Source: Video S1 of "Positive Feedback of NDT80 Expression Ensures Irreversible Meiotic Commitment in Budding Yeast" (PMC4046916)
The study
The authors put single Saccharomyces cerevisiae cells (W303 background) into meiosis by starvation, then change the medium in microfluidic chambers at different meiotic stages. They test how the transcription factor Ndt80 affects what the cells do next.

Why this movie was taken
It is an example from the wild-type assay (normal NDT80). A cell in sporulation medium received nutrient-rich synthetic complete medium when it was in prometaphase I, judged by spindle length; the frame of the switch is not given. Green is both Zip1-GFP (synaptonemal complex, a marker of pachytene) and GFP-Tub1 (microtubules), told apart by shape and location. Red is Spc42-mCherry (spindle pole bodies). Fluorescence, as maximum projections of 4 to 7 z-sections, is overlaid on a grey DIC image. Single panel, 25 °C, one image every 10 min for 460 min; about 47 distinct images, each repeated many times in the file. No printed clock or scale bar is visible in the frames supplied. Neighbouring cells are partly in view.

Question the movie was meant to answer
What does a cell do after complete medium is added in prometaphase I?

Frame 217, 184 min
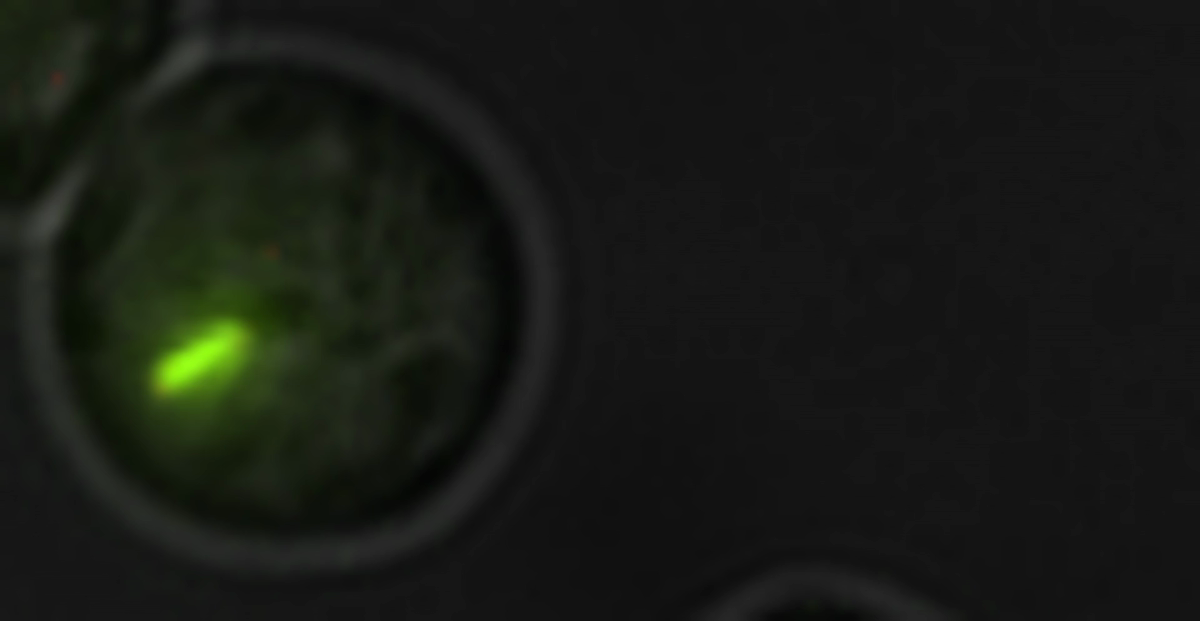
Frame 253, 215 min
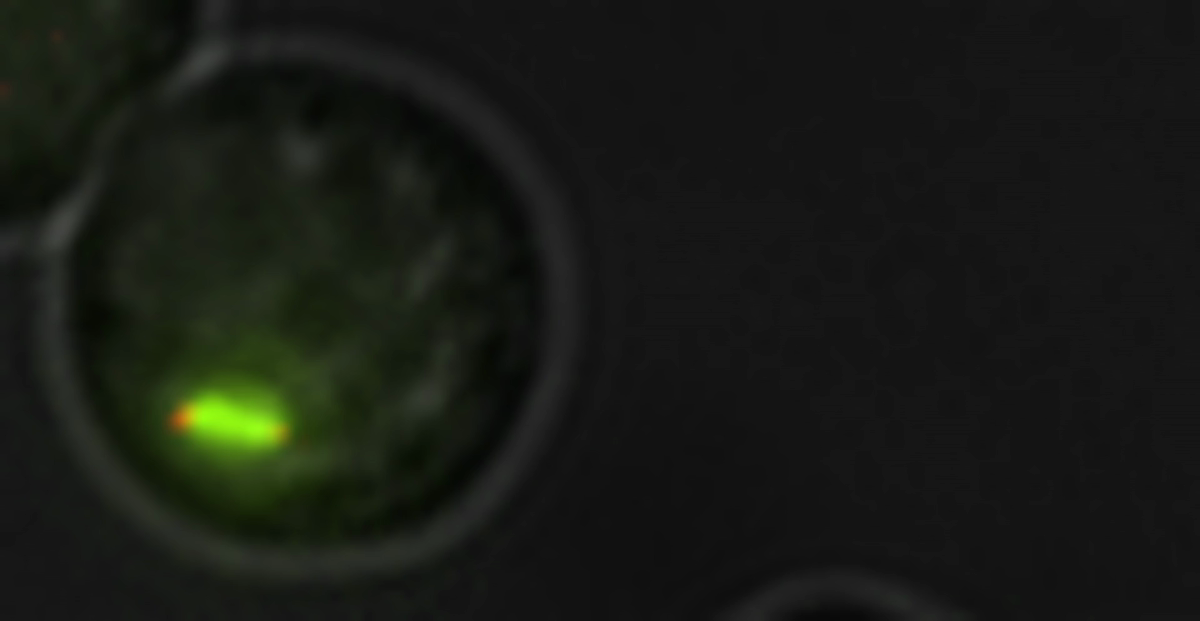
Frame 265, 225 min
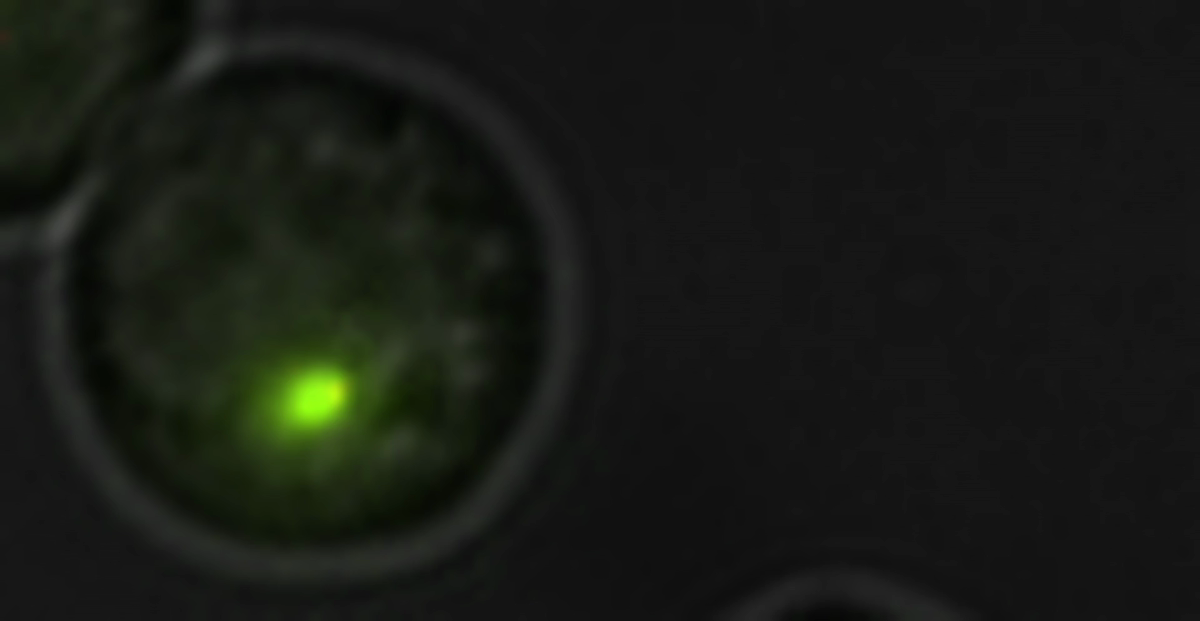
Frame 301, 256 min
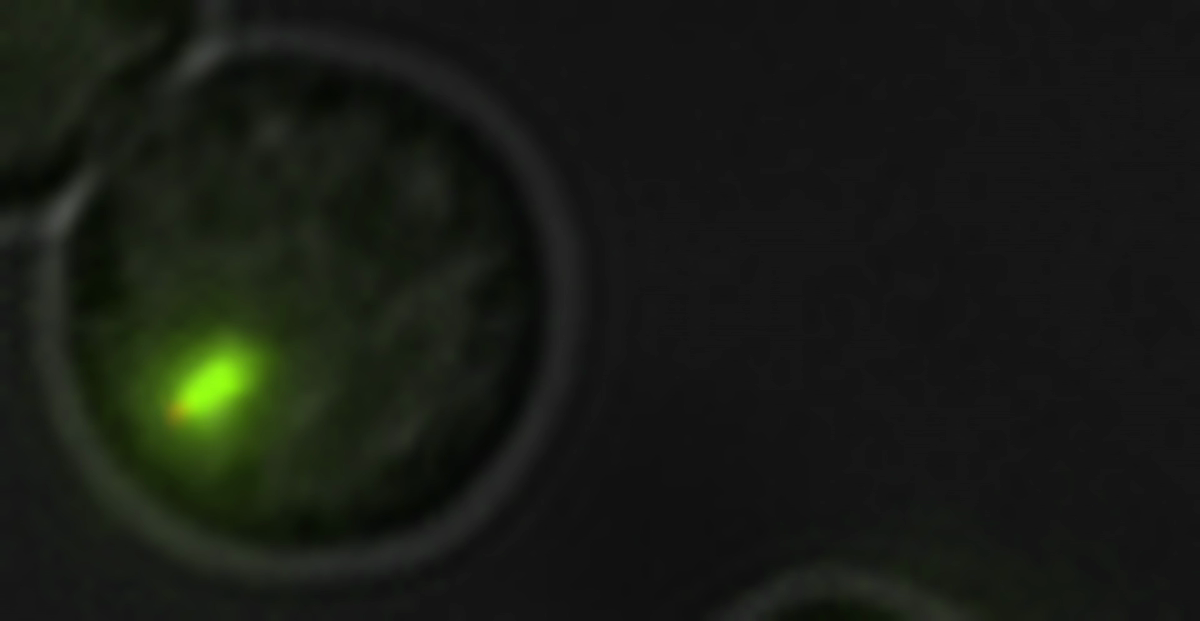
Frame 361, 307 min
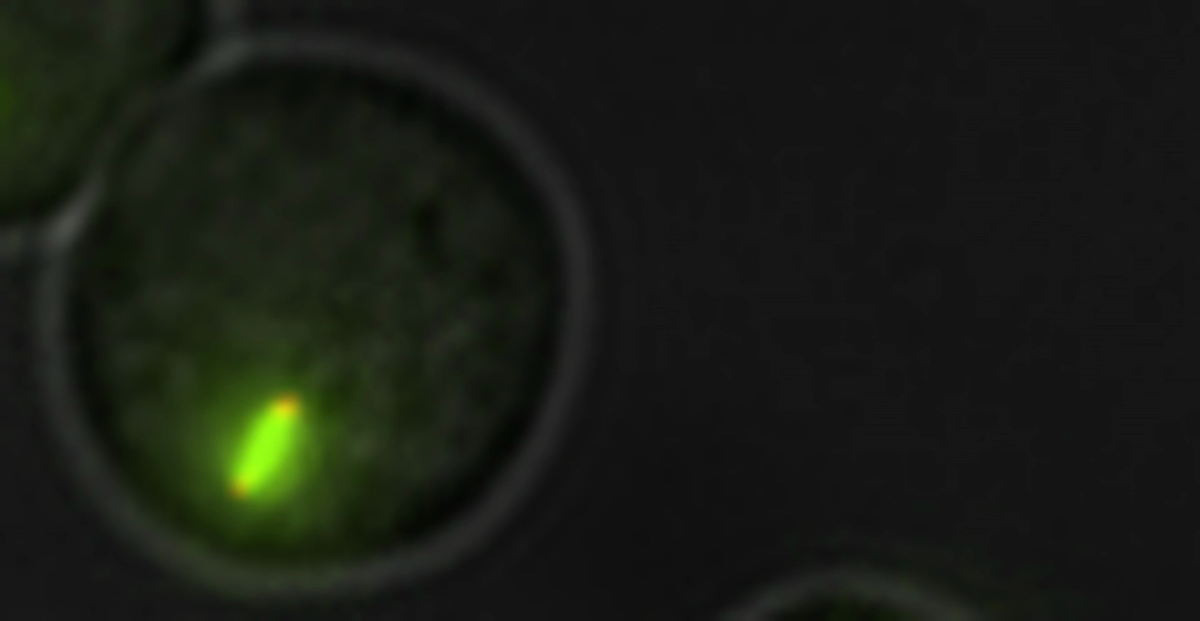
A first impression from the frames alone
A spindle built in meiosis I appears to be kept and reused for a budded, mitosis-like anaphase. Seen: Spc42 poles separate once, by about 143 min. A short bar persists through every sampled image, and that bar then aims at the bud and elongates through the neck by 399 min. The compact profiles at 164-170, 225-250 and 286-289 min are best read as end-on views, because two poles at the old spacing return afterwards. Known: homologues should already have recombined and be linked by chiasmata at this stage, while a budded division normally separates sisters. Inference: the cell may have changed its division programme around an existing spindle, without returning to an interphase array. What separated (homologues, sisters or a mixture) is then an open question, with possible consequences such as loss of heterozygosity or aneuploidy in the two products.

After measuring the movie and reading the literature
Yeast cell leaving meiosis keeps its spindle
A yeast cell given food just after it built its first meiotic spindle seems to keep that short spindle for about four hours, then grows a bud and uses what is probably the same spindle to divide into it.

The movie cannot show what segregated, because chromosomes are unmarked, and cannot prove that the spindle is the same one, because images are 10 min apart and nothing marks its identity. Within those limits the observation holds.

A budding yeast cell fed before commitment returns to mitotic growth. Most work studies return in prophase I, before the poles separate. Video S1 shows a later return, with a spindle already built. Of 46 distinct images, 25 lie between pole separation (frame 169) and the last before anaphase. A bar or spot is present in 25 of 25, and none has more than two poles. The upper limit of pole distance stays near 105-110 px for about 200 min, rises to 144 px, then reaches 468 px through the bud neck. The spindle moves toward the bud side at frame 373, and the bud is faintly visible from about frame 385.

Several measurements go the other way. Two poles are resolved in only 14 of 25 images, and in none of images 22-29. Short profiles are commoner than random tilt predicts, and three are consecutive. The spindle also thickens and green signal rises about 2.4-fold, so it is not unchanged. Still, images 25-27 and 29 show long bars, no single-pole fan appears, and the cell in Video S2 that finished meiosis has similar compact profiles. I put retention of one spindle at about 80% and collapse with rebuilding at about 12%. Reduplication is unlikely: four poles are obvious in S2.

Video S4, a promoter mutant fed in metaphase I, repeats the sequence in outline, with two or more pole peaks in 21 of 23 images before anaphase through the neck. That makes 2 of 2 cells, only one wild type. S4's spindle lengthens and then shortens, so the steady length in S1 does not repeat.

The source paper largely shows this. Fig. 2D appears to be the same cell, flipped, with a bipolar spindle at feeding and in each still until division at 250 min; Fig. 6A shows the mutant. The text reports 64% return from prometaphase I. In the parts I read it does not name spindle re-use, plot length after feeding or test segregation in these cells.

Return from an ndt80 arrest is equational, 1 sectored colony of 2767, and sequenced mother-daughter pairs agree. Sister separation is thus expected, but those studies do not cover cells known to have a bipolar spindle at return.

Verdict: real and already displayed in the source figure. What is left is a parked spindle of about 2.1-2.2 µm in one cell.

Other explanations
1. Spindle collapses and rebuilds between images, most plausibly within im22-25 (about 12%). For: three consecutive short profiles, no two-pole image in im22-29, excess of short profiles. Against: full spacing at im21 (100 px) and at im30-34 (up to 110), long bars at im25-27 and im29, no astral fan, 81-91% of neighbouring green kept, same look in S2.
2. Partial shortening without the poles rejoining (about 5%). Projection cannot separate this from tilt; it would leave the main claim standing.
3. Pole reduplication and a new spindle after cell-cycle re-entry (under 2%). Four poles are easily seen in S2; S1 never exceeds two before anaphase. In S4 a third peak appears in im12, 14 and 16, but only at 25 units, the detection threshold, and I treat it as noise.
4. Artefact of repeated frames, drift or focus (under 2%). Repeats are known. Red dims in some images (im15, im18), so single-image pole counts are lower bounds.

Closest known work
PMC4046916 (opened; source, nearest): same cell type and outcome, and Fig. 2D and 6A display the retained bipolar spindle. Left over: spindle length over time after feeding, and what segregates.
PMC3102748 (opened by passages): ndt80-delta return to growth is equational (1 sectored colony of 2767) and without replication. Differs: poles duplicated but unseparated, so no spindle at return.
PMC4734685 (opened by passages): sequenced mother-daughter pairs, equational segregation, widespread loss of heterozygosity, over 94% of budded cells gave two viable products. Differs: described as return from prophase I, spindle stage not scored.
PMC8589840 (abstract only): return to growth gives recombination and loss of heterozygosity in hybrids.
PMC3525924 (abstract only): premature kinetochore-microtubule attachment makes meiosis I mitosis-like; not a return-to-growth study.

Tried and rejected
Integrated green as a test of end-on view against collapse: not decisive because of display saturation and maximum projection. Orientation statistics: came out slightly against pure random tilt, but n = 22 and images are not independent. Red channel alone: green bleeds in, so subtraction was used. S3 as a repeat: rejected, different history and no pole marker. Searches for a paper stating re-use of a meiosis I spindle found none; the index covers open papers only, so weak evidence.

